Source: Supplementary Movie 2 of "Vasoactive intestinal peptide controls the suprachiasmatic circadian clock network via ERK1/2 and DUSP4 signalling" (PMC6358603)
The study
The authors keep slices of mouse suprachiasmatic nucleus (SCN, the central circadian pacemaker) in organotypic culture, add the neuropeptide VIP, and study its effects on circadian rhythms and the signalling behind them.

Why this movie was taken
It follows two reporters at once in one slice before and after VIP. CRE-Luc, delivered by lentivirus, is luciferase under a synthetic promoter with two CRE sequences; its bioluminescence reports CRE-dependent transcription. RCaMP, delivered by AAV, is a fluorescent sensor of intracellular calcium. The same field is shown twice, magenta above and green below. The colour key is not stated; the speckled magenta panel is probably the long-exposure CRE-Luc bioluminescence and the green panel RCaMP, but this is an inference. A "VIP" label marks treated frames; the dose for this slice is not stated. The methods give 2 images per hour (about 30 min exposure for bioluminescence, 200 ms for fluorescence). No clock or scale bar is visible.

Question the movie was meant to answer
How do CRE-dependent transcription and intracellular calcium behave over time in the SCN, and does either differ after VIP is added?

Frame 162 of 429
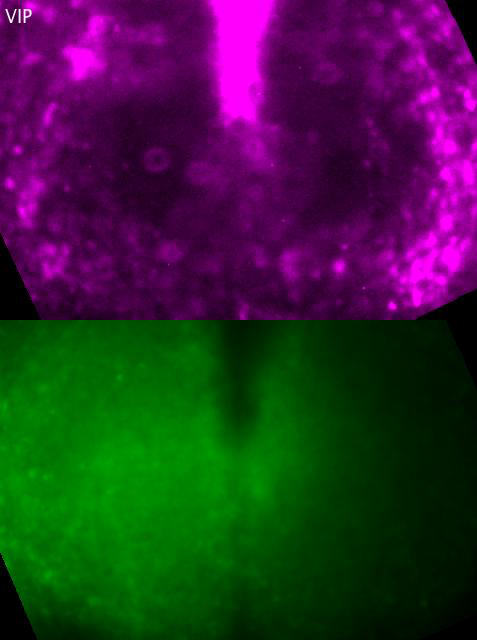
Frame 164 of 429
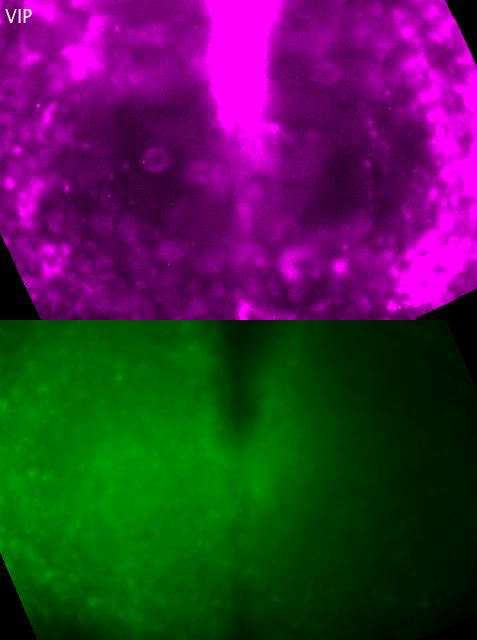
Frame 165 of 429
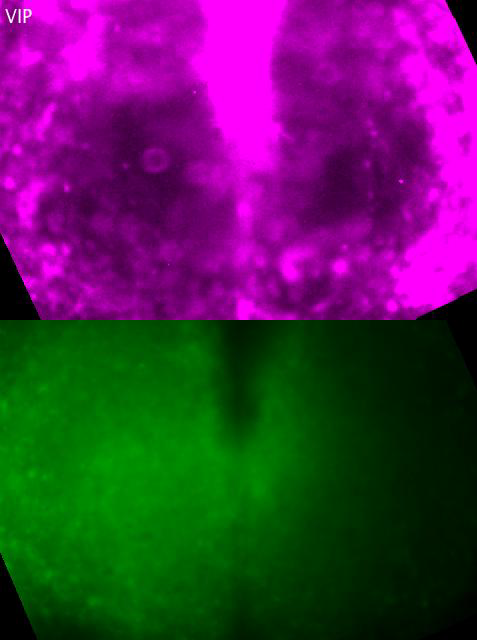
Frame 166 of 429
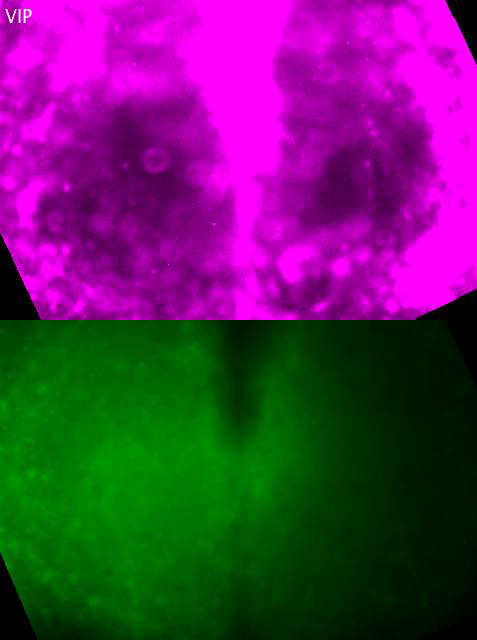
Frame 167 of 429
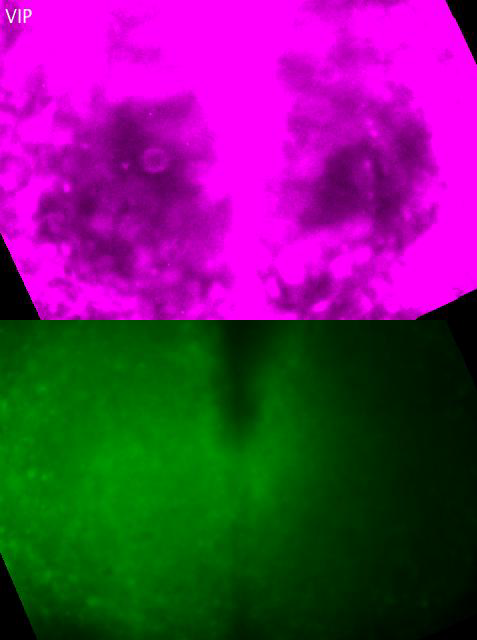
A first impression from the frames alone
The least rhythmic CRE-Luc compartment is the first, strongest and longest responder to VIP. Before VIP the ventricular band barely cycles and slowly dims over three days. Within the first hour of the label it more than doubles and reaches the display limit while the nuclei are still dim, and its upper part is still saturated at frame 429. It shows little RCaMP, so the CRE response occurs where no calcium signal is available for comparison. Seen: order, strength and persistence. Inference: ependymal cells, tanycytes or periventricular astrocytes have their own VIP-sensitive cAMP pathway and may form a non-neuronal VIP compartment beside the clock. Better VIP access at the surface, high lentiviral load in the lining, or a luciferin or medium effect are alternatives.

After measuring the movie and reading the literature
Brain-ventricle lining answers VIP before the clock
In the one brain slice filmed, after the clock peptide VIP was added, the band at the fluid-filled cleft between the two clock nuclei, which showed very little daily rhythm, doubled its cAMP/calcium-responsive reporter signal roughly one to two hours before the nuclei did, and was still at least twice its starting level more than five days later, when the nuclei were back at or below theirs.

What cannot be tested comes first. This is 1 of 1 CRE-Luc slices, with no imaged vehicle, cell marker, receptor block or unclipped exposure. The light at the ventricle is seen; its cell type, receptor and dependence on VIP in that place are inferred.

The SCN is two neuronal clock nuclei beside the third ventricle, synchronised by VIP. The source paper reports that added VIP drives CRE-dependent transcription for days in the slice as a whole. The first reader noticed that the earliest and most lasting light came from the cleft between the nuclei.

Before VIP the upper band has two walls with a dip between, where neuronal RCaMP is lowest. Its daily cycle is 3-4% of its mean against 26-29% in the nuclei. In grey levels the gap is only about twofold, so part of the contrast is a high steady signal, and tissue at the image margins can be equally flat.

After VIP both band regions depart from baseline at frame 159, before all ten other regions. They double at 160.4-160.9, the nuclei at 163.5-164.2, about one and a half hours later; a large offset correction leaves the order but cuts the lead over the left nucleus to about half an hour. At frame 160, 72% of band pixels but 1.3% of others had risen by half. At the end the band is still at least 2.1-2.3 times baseline and the nuclei 0.75-0.88. Persistence is not unique: the lower strand, which contains one bright cell, ends at 2.15, and isolated cells and the ventral midline edge also stay bright. 'Strongest' cannot be claimed, because the band clips at 2.1-2.5-fold while the nuclei show 6-7.

Focus moved, and frames were probably lost, just before the label, so VIP may have gone in at frame 157/158. The lower band was flat at 158 and an earlier step at 113 caused no rise. Glare accounts for part of the halo, so no wave is claimed. Movie 1, with PER2::LUC, shows no early cleft response.

The leading explanation, at about even odds, is a VIP response in lining cells. Syn-driven RCaMP would be absent from glia, which also means calcium in the lining is unknown. Surface access may give the lead and viral load the brightness; neither readily gives persistence, though slow luciferase loss might. A reporter slice shows no VpacCre-labelled cells in the midline wedge, which counts against VPAC2 there.

The nearest paper is the source itself, at slice level; ependymal clock rhythms are known lower in the hypothalamus. What remains new is the location, order and duration in one slice. Unsaturated imaging with vehicle, VPAC blockers and vimentin/GFAP staining would decide.

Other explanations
Not all mutually exclusive.
1. Access: VIP reaches cleft and slice surfaces first. Other edges also rise early. Explains order, not persistence. 45% as a contributor, 15% as the whole cause of the lead.
2. Viral load: lentivirus was dropped on the slice and may collect in the cleft. Explains high baseline, early clipping and the large absolute rise; not fold lead or persistence relative to baseline. 15% as main cause.
3. Periventricular neurons: low Syn-RCaMP argues against but poor AAV transduction is not excluded. 15%.
4. Luciferin, medium or handling: whole-slice vehicle is flat, the 113 pause gave no rise, Movie 1 cleft does not jump; no vehicle image of this region. 7%.
5. Optical: focus shifted at 158, but the lower band was flat there (99, 97) before rising at 159-161. Glare explains part of the halo within 50-60 px, so no outward wave is claimed. 3% as main cause.
6. Slow loss of luciferase rather than lasting drive: half-lives elsewhere are 19-34 h, right rim 80-94 h; not measurable in the clipped band. It bears on duration only and is not excluded.

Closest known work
Nearest: PMC6358603 (source, opened): the same VIP induction of CRE-Luc at whole-slice level. Left as new: its location, order and duration at the ventricular band, in one slice.
PMC2745382 (opened, passages): ependymal layer of the third ventricle in mediobasal hypothalamus has PER2::LUC rhythms in 11/12 slices lasting ~3.6 days. Same kind of tissue; no VIP and no CRE reporter.
PMC3666084 (opened, passages): same lentiviral CRE-luc in SCN slices, rhythmic scattered cells and Gq induction; no lining response in the passages read.
PMC3084722 (opened, ependyma passages): Vipr2-/- Arc/ME/PT complex; leaves the ependymal contribution open.
PMC7341843 (opened, passages): VIP/VPAC2 neuronal axis of the SCN; no lining response found.
PMC9602552 (opened, passages): forskolin raises CRE-luc within 1 h in SCN cells, so a prompt onset is ordinary.
PMC12121465 (opened, passages): SCN slices contain ependymocytes, tanycytes and astrocytes; no Vipr match. PMC12915189 (opened, passages): VIP acts on PER2::LUC most near the SCN centroid. PMC9104898 (opened): no Vipr or VIP match.
VIP responses of cortical astrocytes are a memory lead, not checked.

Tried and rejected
Focus shift as cause (lower band flat at 158). Camera offset as cause of the lead (survives 0-18 levels but shrinks to ~0.5 h). Brightness threshold alone (fold and SD onset agree). Handling pause alone (frame 113). Repeated frames (none). 'Strongest' as peak or fold (untestable). Outward wave (not separable from glare). Persistence unique to the band (rejected: lower strand 2.15x, isolated cells). Late cycling of the strand (none clear). A check failed and a check gave no search; neither is evidence.

